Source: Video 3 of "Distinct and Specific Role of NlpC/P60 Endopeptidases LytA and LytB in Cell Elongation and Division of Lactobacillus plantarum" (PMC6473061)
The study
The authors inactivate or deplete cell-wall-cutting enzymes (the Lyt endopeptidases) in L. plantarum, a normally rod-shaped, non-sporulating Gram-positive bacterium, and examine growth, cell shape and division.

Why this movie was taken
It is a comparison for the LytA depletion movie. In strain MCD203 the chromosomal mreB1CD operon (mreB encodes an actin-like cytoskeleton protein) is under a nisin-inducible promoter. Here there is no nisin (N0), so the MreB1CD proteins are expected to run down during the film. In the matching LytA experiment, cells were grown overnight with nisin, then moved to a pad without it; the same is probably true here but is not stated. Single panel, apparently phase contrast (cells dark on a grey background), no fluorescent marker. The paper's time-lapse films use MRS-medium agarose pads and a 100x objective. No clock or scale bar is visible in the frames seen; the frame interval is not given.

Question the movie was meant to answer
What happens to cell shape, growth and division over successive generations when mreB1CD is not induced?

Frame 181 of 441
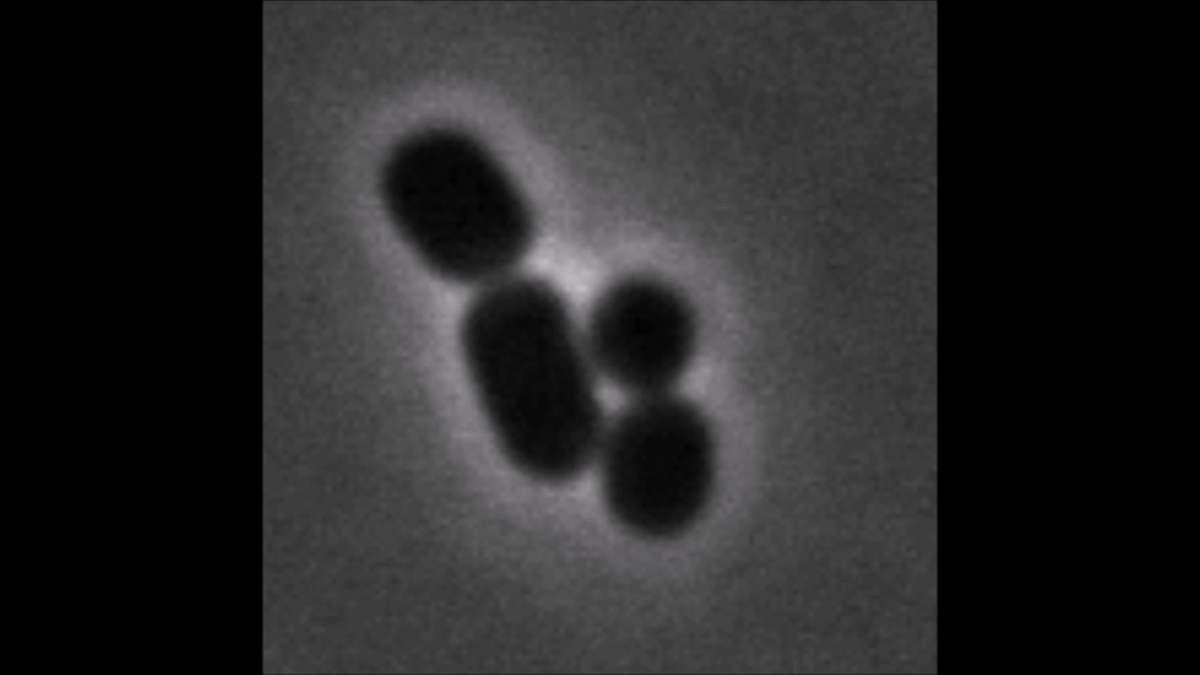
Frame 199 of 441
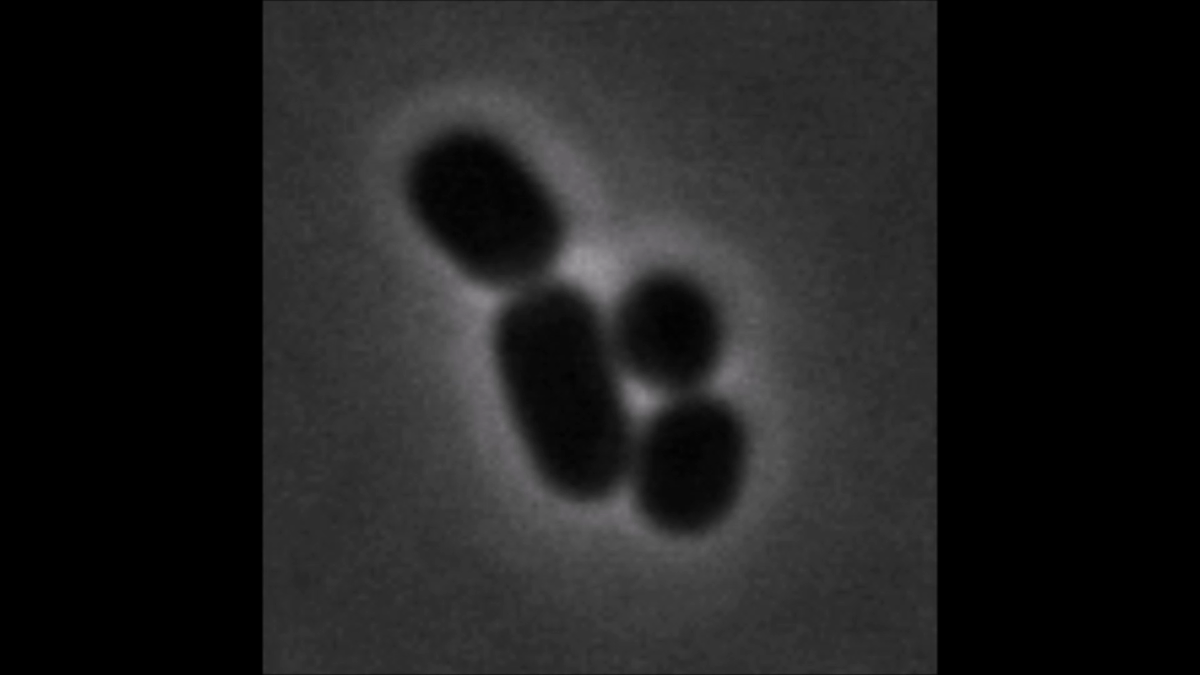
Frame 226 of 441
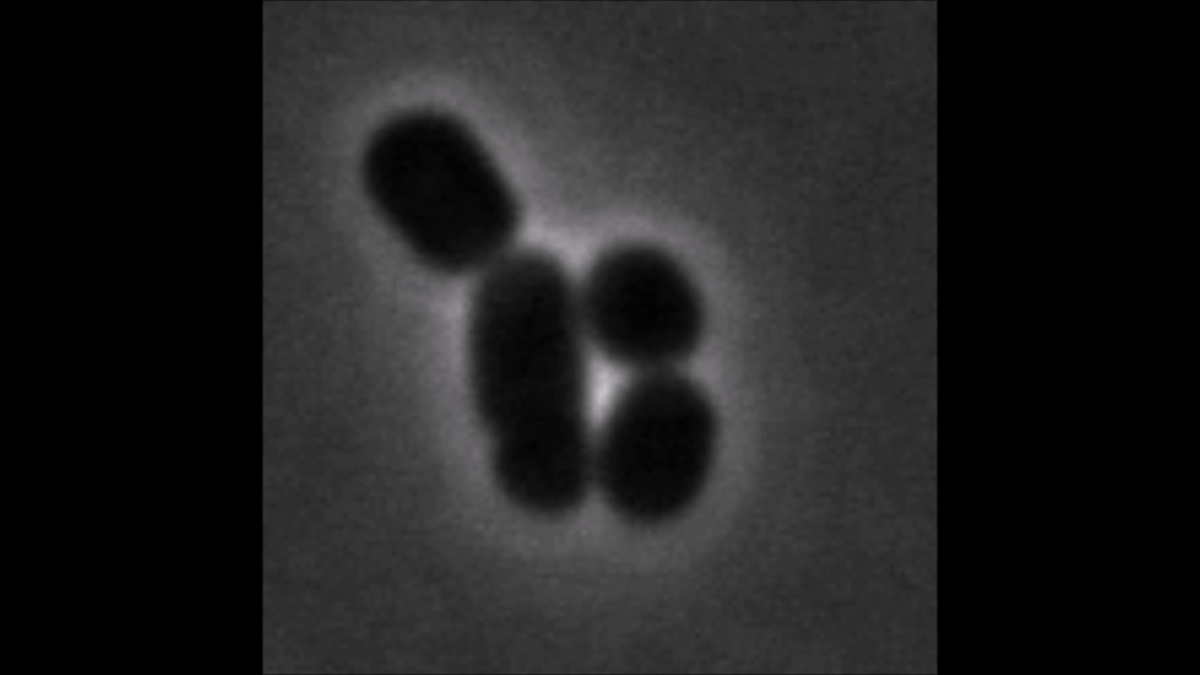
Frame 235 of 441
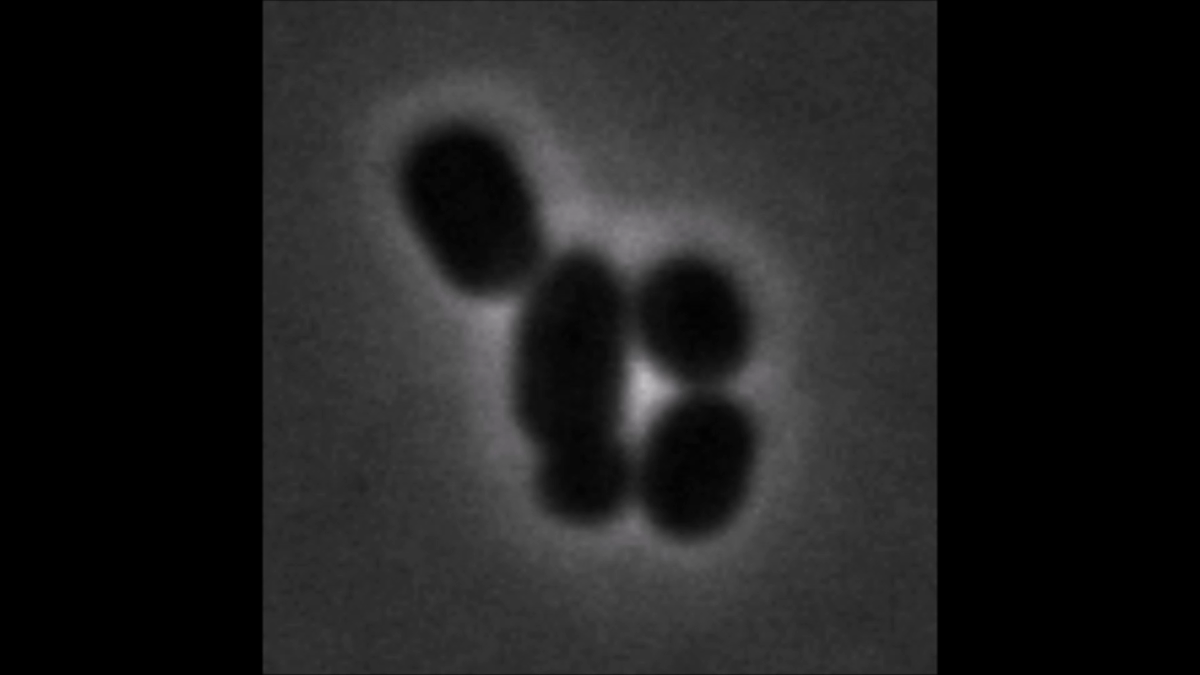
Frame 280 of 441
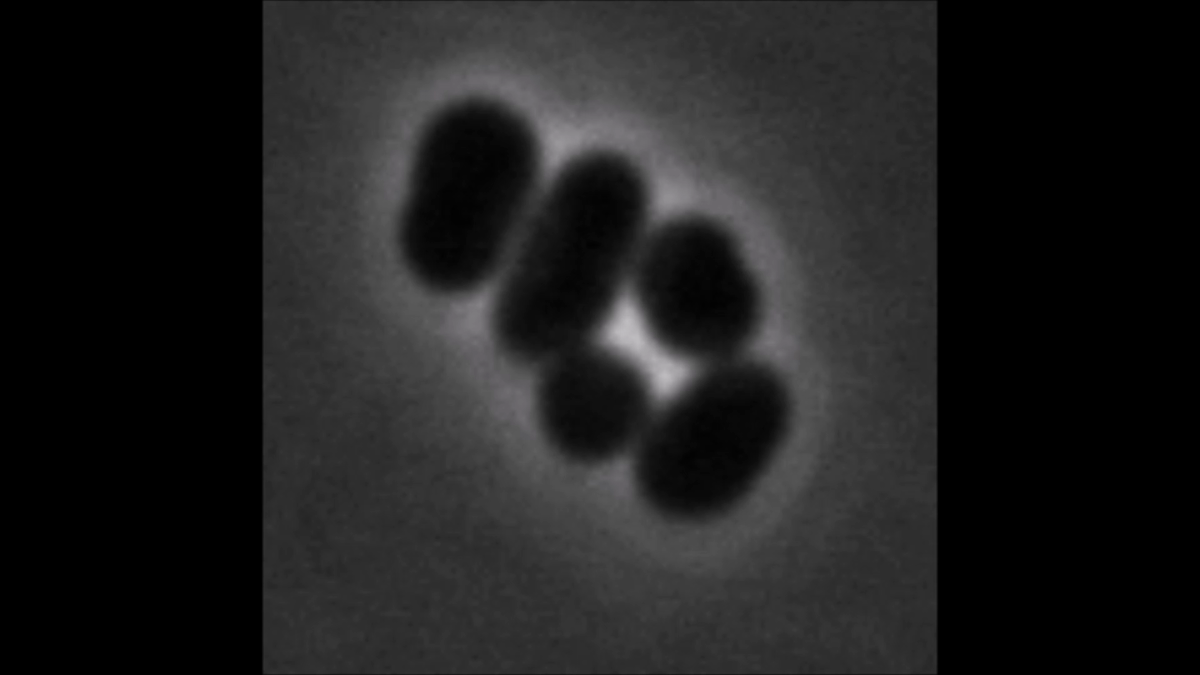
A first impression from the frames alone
A stubby cell rebuilds a rod without nisin while a longer relative, with less growth since birth, bulges first. Seen: the stubby cell starts with almost no cylinder at frame 174, roughly doubles in length at nearly constant width by about frame 343, and turns egg-shaped only after dividing. The outer short rod, born at about the same time with more side wall, gains proportionally less length yet is already bulging by frames 325-343. Simple dilution by growth, and the idea that cells born with little side wall fail first, would both predict the reverse order. Inference: unequal inheritance of MreB1CD, promoter leak differing between cells, or a local effect of the outer rod's stalled division site may decide when width control fails.

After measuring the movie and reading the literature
Related cells lose rod shape in unexpected order
In one film of a rod-shaped bacterium expected to be running out of its shape-keeping proteins, one stubby cell lengthened at constant width while a related, longer cell that had grown less was already swelling; this is one pair of cells, its cause is untested, and mixtures of rods and spheres are already known from similar depletions.

When a rod-shaped bacterium stops making MreB1CD, existing protein should thin out with growth and side-wall elongation should fail. If dilution alone set the moment, the descendant that had grown most would fatten first. In this film one pair of cells, with no replicate, does the opposite.

Seen: the stubby cell lengthens from 123 to 225 px between frames 167 and 347 at a maximum width of 94-107 px. The outer rod lengthens only 1.34-fold before its old-pole half exceeds its own noise, at frame 329, reaching 128 px by frame 374 from a baseline of 105. The stubby cell passes the same test at frame 383, after dividing, 25-30 min later by the paper's 5-min panels. The outer rod's bulge survives three thresholds and a gradient-edge measure.

Counting growth from early in the film does not restore the expected order. When the outer rod fattens, its lineage has grown 1.9-2.2-fold in area and the stubby lineage 2.3-2.6-fold, for four choices of starting frame. That gap is smaller than a first estimate from an earlier, less certain start.

Several measurements weaken the finding. The outer rod is 20-30 min older, so both cells fatten about 105-120 min after birth and simple age explains the order. The stubby cell was never a sphere, so it did not rebuild a rod from nothing. Some of its later lengthening coincides with rotation and could be a tilted cell lying flat. Crowded cells give unreliable outlines: the inner rod's area appears to fall by about 30%. Fattening follows a waist in both cells, but four of four earlier constrictions happened without widening, so division is not a sufficient trigger.

Untested: the cause. No protein is labelled. The likeliest account, by inference, is that residual side-wall synthesis fails cell by cell and then keeps failing. Unequal inheritance, promoter leak and age remain open.

WT cells do not bulge; no other movie depletes MreB. The LytA film has one bulbous cell, judged by eye. The paper prints this film as Supplementary Figure 6 and says cells rapidly become unable to elongate after one or two cycles; it does not mention the contrast, and one cell here mildly qualifies that sentence. The nearest opened paper, PMC5854468, already describes mixed rods and spheres, faster growth of rod-like regions and irreversible widening in B. subtilis. What remains new is one measured pair in another species: a new case of a known kind, of low interest until many lineages with labelled MreB are followed.

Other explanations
1. Unequal inheritance of MreB1CD or promoter leak (about 20%): fits the order, and the first division is unequal; untested, no protein label.
2. Clock time since birth (about 15%): O is older and fattens first, at similar age (about 105 vs 120 min); two cells cannot exclude it. Against: the inner rod, O's sister, never fattens, though its outline is unreliable.
3. Constriction or division triggers fattening (about 5% as sole cause): a waist precedes the bulge in O (waist 3 px at frame 311, bulge 329) and S (waist 5 px at 338, bulge 383), but 4 of 4 earlier constrictions did not widen.
4. Tilt, focus or halo artefact (about 5% for the main contrast): the inner rod's measured area falls 15,354 -> 10,507 and one sibling's apparent width 94 -> 77. O's bulge is over 20 px at all thresholds.
5. Confinement by neighbours (about 5%): the inner rod stays narrow in the crowded interior, but O and S both lie at the edge.
6. Suppressor or revertant in S: unlikely, since S later fattens; the paper suspects reversion in another strain.

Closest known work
Nearest: PMC5854468 (opened, passages read). Same: in B. subtilis, PBP2a depletion gives mixed spheres and rods of differing widths; rods swell continuously without reversal; rod regions grow faster; intermediate TagO gives repeated rod formation and reversion. Differs: not MreB depletion, and no order of failure against growth in the passages read.
PMC8782873 (opened, passages): delta-mreB B. subtilis bulges locally; no lineage timing in the passages read.
PMC6429040 (opened, passages): L. plantarum CRISPRi; MreB appears only as background there.
PMC6473061: source.
Left as new: only the measured order of widening against growth in one related pair in L. plantarum. Searches 20-22, 27, 28, 31, 32 returned no title or abstract on this.

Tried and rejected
Repeated frames; per-frame normalisation for darkening; thresholds, gradient edges, edge sharpness. 'Constriction triggers bulging', offered in my first draft, rejected after measuring all six constricting cells (2 of 6). The lineage growth gap was recomputed from later starts and shrank, but kept its sign at all four starts. 'The old-pole half fattens' is 2 of 2 with poles tracked by eye, too few to claim as a rule. Founder about 100 px wide vs 79 px in WT, but equal magnification was not verified. The a check script failed before its noise statistic; a check completed it.

